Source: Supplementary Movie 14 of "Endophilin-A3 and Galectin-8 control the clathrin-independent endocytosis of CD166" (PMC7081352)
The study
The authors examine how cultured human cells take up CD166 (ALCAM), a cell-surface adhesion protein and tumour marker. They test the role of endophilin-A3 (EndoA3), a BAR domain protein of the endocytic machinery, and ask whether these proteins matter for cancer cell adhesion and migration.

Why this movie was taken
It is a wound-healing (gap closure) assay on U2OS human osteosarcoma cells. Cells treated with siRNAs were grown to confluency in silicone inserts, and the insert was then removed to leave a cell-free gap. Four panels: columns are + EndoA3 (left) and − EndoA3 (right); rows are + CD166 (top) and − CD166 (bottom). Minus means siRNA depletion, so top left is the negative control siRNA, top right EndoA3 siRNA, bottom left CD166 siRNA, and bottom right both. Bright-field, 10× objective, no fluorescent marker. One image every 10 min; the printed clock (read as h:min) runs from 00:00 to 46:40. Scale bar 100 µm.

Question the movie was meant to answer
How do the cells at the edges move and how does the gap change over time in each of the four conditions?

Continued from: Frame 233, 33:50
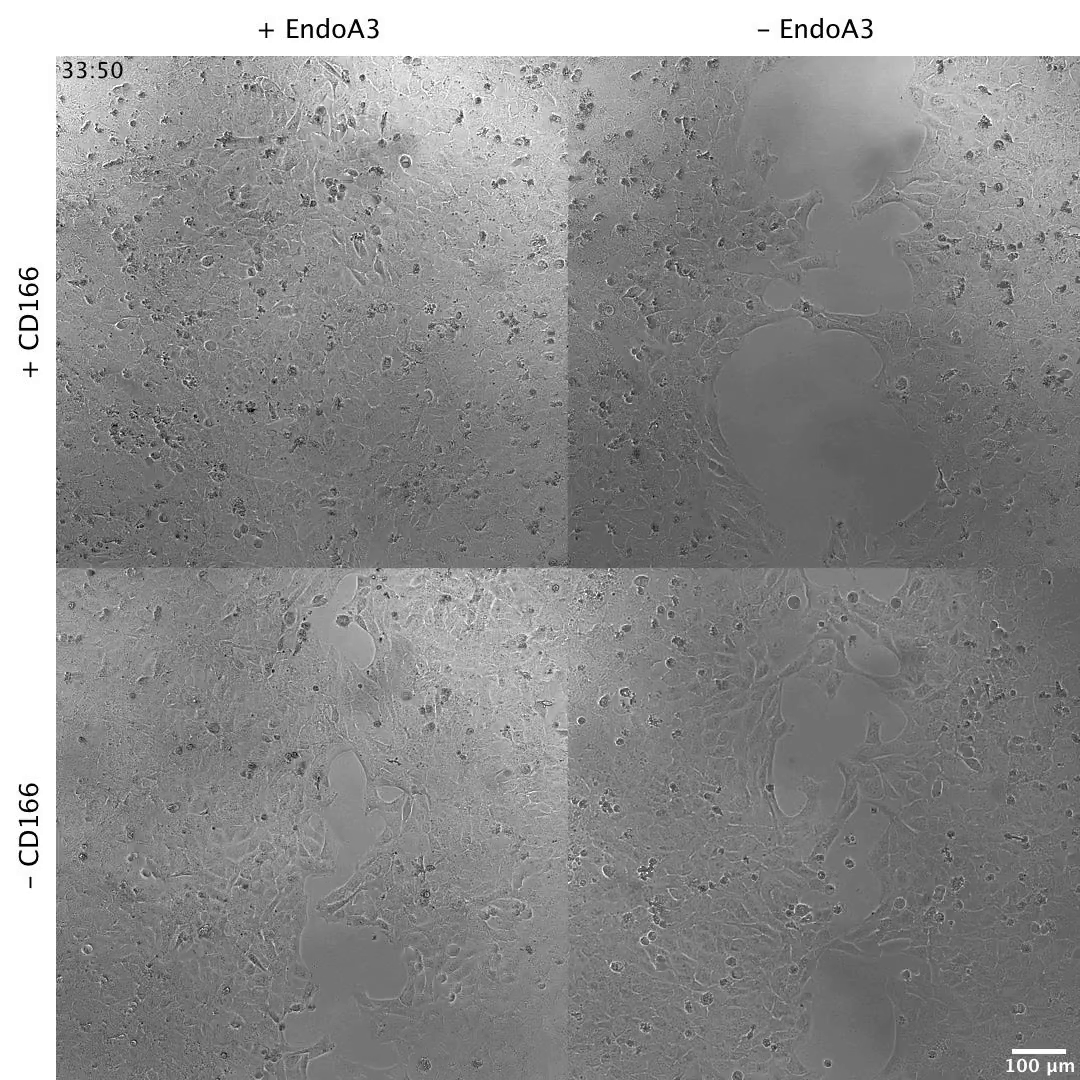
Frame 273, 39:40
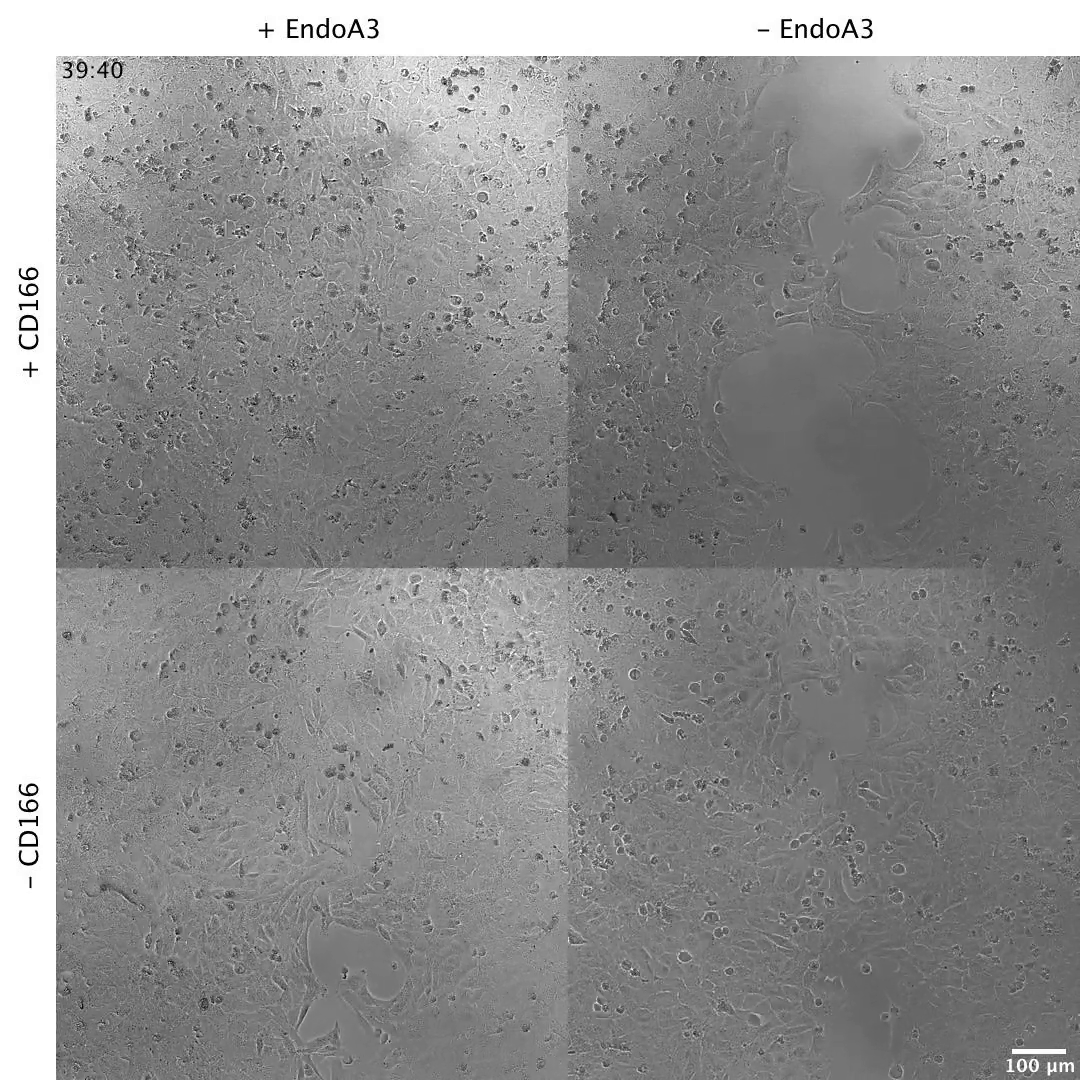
The sheets are now sealing enclosed openings from several sides, and the CD166-depleted cells are nearest to finishing. Their uppermost opening shrinks steadily to a remnant about 40 µm wide, and the middle slot fills to one of roughly 50 µm. Their long-stalled tongue comes within touching distance of the opposite margin at about 37 h and is firmly joined at about 39 h, leaving a smooth-edged bay about 180 µm wide and a smaller one below it. That stall was thus a delay, not an inability to make contact without normal CD166.

Double-depleted sheets likewise erase most of their upper bays and connecting strip, leaving two openings of about 130-160 µm. EndoA3-depleted cells now subdivide their middle gap and narrow the upper one to about 240 µm. A point from one side of the large lower bay advances about 60 µm, but the surrounding arcs barely move, so this sheet remains slowest.

Rounded cells become more numerous, including on the closed control, probably through division or death. At this age proliferation may help fill gaps, so closure no longer measures migration alone.

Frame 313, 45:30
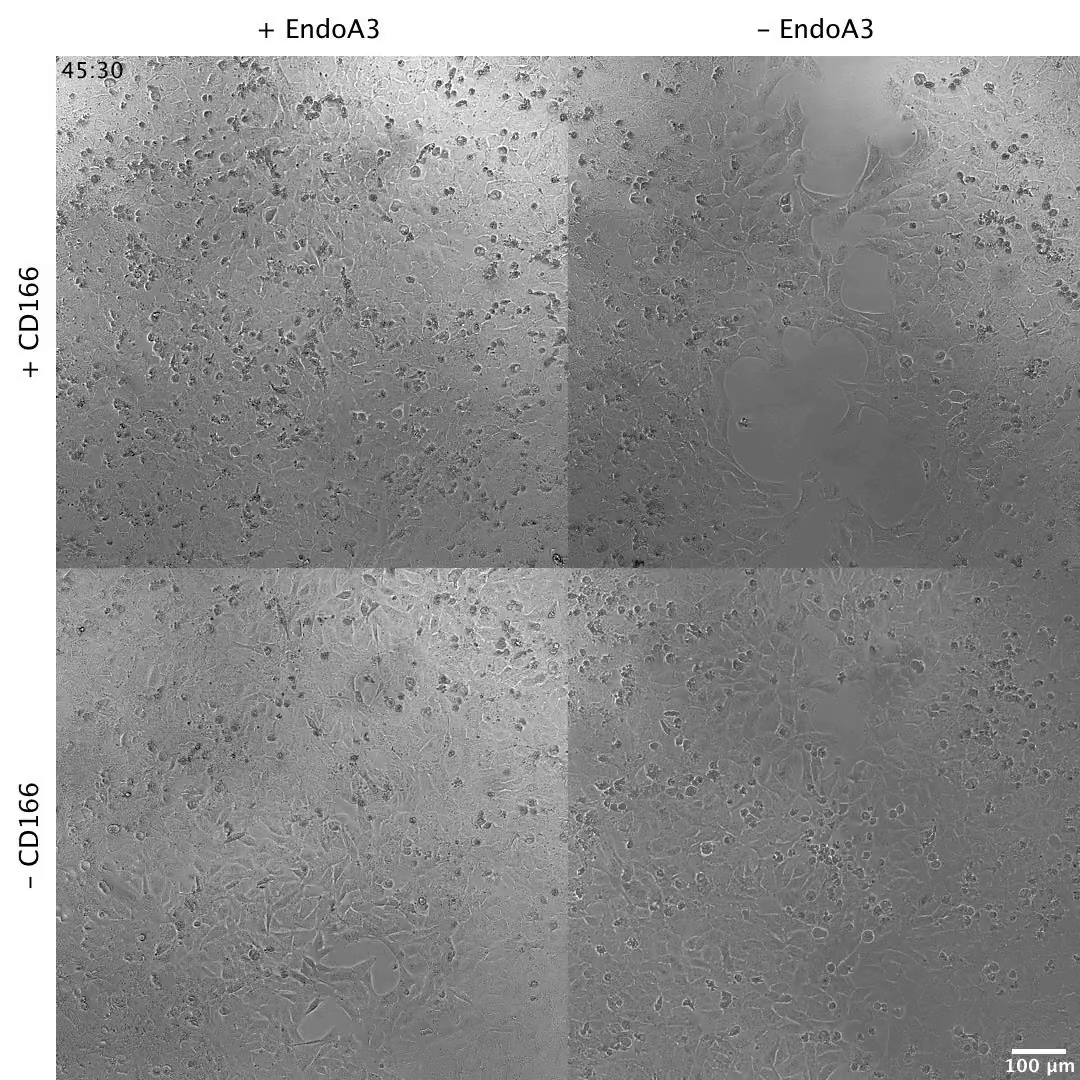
The depleted sheets are still sealing their last openings, and the double-depleted cells now about match the CD166-depleted ones. Double-depleted cells fill most of their lower opening and shrink the upper one to roughly 100 µm. CD166-depleted cells close their uppermost opening by about 41 h and their middle slot by about 43 h. A lobe of cells pushes into their larger bay, making it kidney-shaped and about 150 µm wide, while the small bay below it persists.

EndoA3-depleted cells do advance: one margin of the upper gap moves in by roughly 70 µm or more, and the middle openings shrink. Around the large lower bay, cells creep inward at the points between arcs, dividing it into lobes, while the widest arc barely moves. Cells along these smooth edges probably protrude little or are held back by the sheet behind them, since contraction along a concave edge would by itself tend to draw it inward.

EndoA3 loss alone therefore leaves the largest gap, and removing CD166 as well coincides with better closure. EndoA3-depleted cells may be hindered by CD166 they cannot internalise, but bright-field cannot test this, and density, survival or proliferation could contribute. The control stays closed.

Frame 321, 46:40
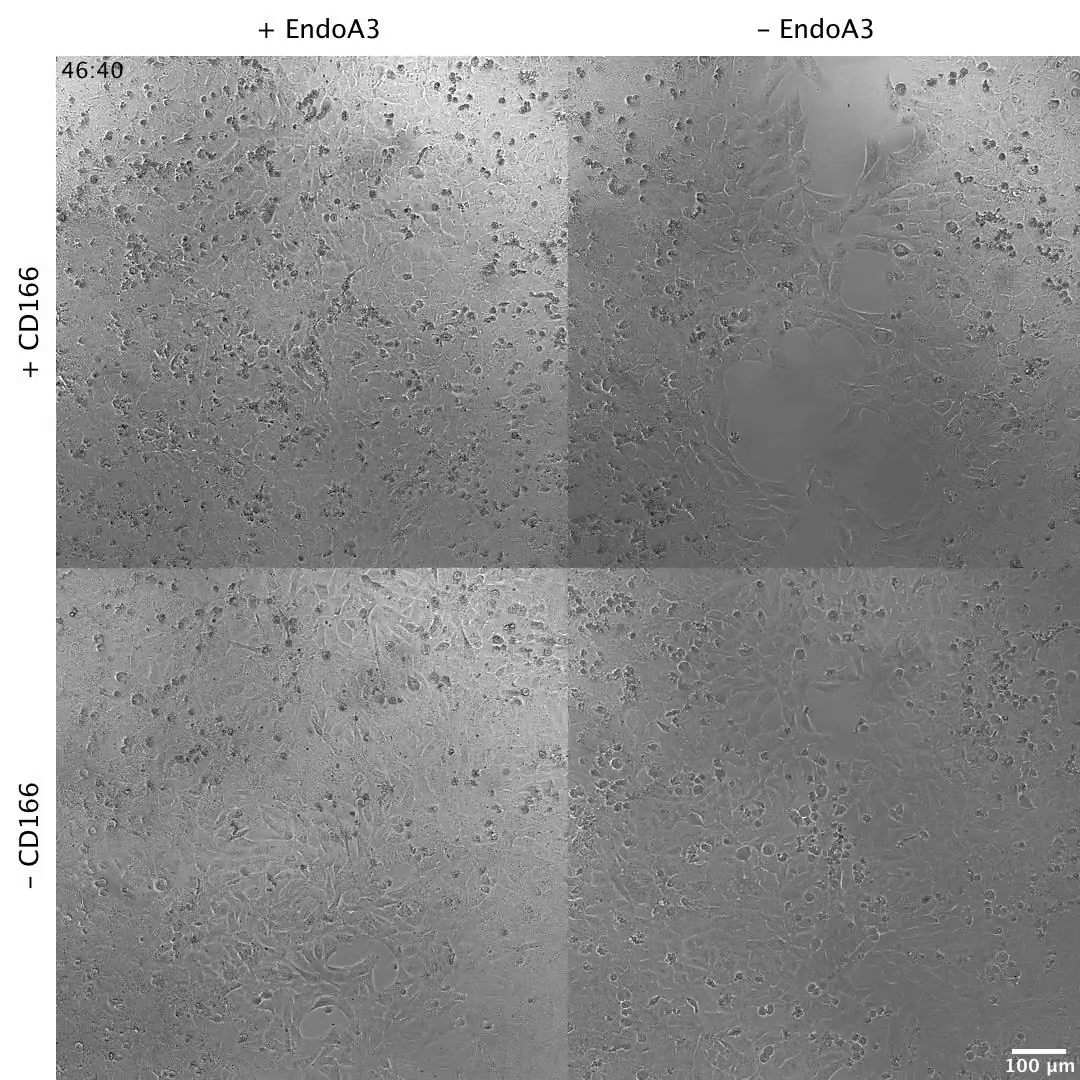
The cells barely alter the gaps over these last 70 minutes, so this is effectively the endpoint. The control remains one continuous layer. CD166-depleted cells keep two small bays, the lower one now rounder, as expected if its margin is under tension. Double-depleted cells stretch along the edge of their last clear opening, still roughly 100 µm across.

EndoA3-depleted cells crowd into the small opening above their middle slot and largely obscure it, but the slot and large lobed bay persist with almost unchanged smooth arcs. Bridging therefore still works better than advance along a broad edge.

Across the movie, control sheets close first, both CD166-depleted conditions nearly close, and EndoA3 depletion alone lags most. This fits EndoA3 supporting migration partly by controlling CD166 at the surface, but uptake is not seen here, and replicates plus proliferation and viability controls are needed.

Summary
When the insert is removed, U2OS cells at the free edges polarise, probably pulling forward with lamellipodia and integrin adhesions, while cell-cell contacts let followers move with leaders. Control cells start within about 5 h, narrow the roughly 440 µm gap to about 150 µm by 10:30, first bridge it at about 12:20-13:30 and form one layer by 22-28 h. CD166-depleted sheets start more slowly, bridge at about 20-22 h, and keep two small bays at 46:40. EndoA3-depleted sheets have narrowed their gap by only about 65 µm by 10:30. Single cells later cross it, but broad concave margins barely follow, leaving a lobed bay over 350 µm across. Double-depleted sheets also start late but narrow by about 110 µm by 10:30, then bridge at several places from about 28 h and end nearly closed. In all depleted sheets, late closure runs through bridges that neighbours widen, leaving enclosed holes, most of which shrink. Proliferation may contribute by then, so late filling is not pure migration.

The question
Control edges advance earliest and fastest, by scattered leaders and collective tongues, and close completely (10:30, 28:00). CD166-depleted edges follow with a delay, as scalloped, mostly connected fronts. EndoA3-depleted edges are slowest, patchy, and still clearly open at 46:40. Double-depleted edges are slow at first but already ahead of EndoA3-depleted ones by 10:30, and finish close to CD166-depleted ones (45:30, 46:40). The movie answers clearly how these four fields close, but only partly what each protein does: it shows one field per condition, with slightly different starting widths, and no readout of knockdown, CD166 uptake, division or death. Two companion movies help. The same four siRNA conditions all close by about 31 h in Supplementary Movie 15 (SUM159 cells), which argues against a general siRNA effect, and LB33-MEL cells given EndoA3 narrow their gap faster in Supplementary Movie 17.

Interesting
First, removing CD166 as well coincides with better closure than EndoA3 loss alone. Surface CD166 that cannot be internalised might hinder migration; a later review says that EndoA3-driven CD166 uptake reduces adhesion and promotes migration of osteosarcoma cells (PMC12457278, citing this study). Confidence from this movie is low to moderate; replicate gaps, surface CD166 measurements, siRNA-resistant EndoA3 rescue and CD166-blocking antibody would test it.

Second, smooth concave margins stall while points and bridges advance, most strikingly after EndoA3 depletion. In epithelial gaps the reverse is reported: concave edges, lined by actomyosin cables, advance fastest and protruding ones wait (PMC4510701). Edge tension alone therefore should not stall these arcs; weak protrusion, weak edge contraction or a sheet that holds its front back are guesses. Staining actin and phosphorylated myosin, cutting the edge by laser, or mild myosin inhibition would test them.

Third, dark rounded cells accumulate late, roughly tripling on the closed control from start to end. The increase is fairly certain; whether it reflects division, death or crowding is not. Many disappear or move within an hour or two, but about a third on the control late on are still in place after two hours, longer than mitotic rounding usually lasts, so some are probably dying or detached. Phospho-histone H3, a caspase reporter and nuclear tracking would separate these, and repeating the assay with proliferation blocked would show how much closure depends on migration.

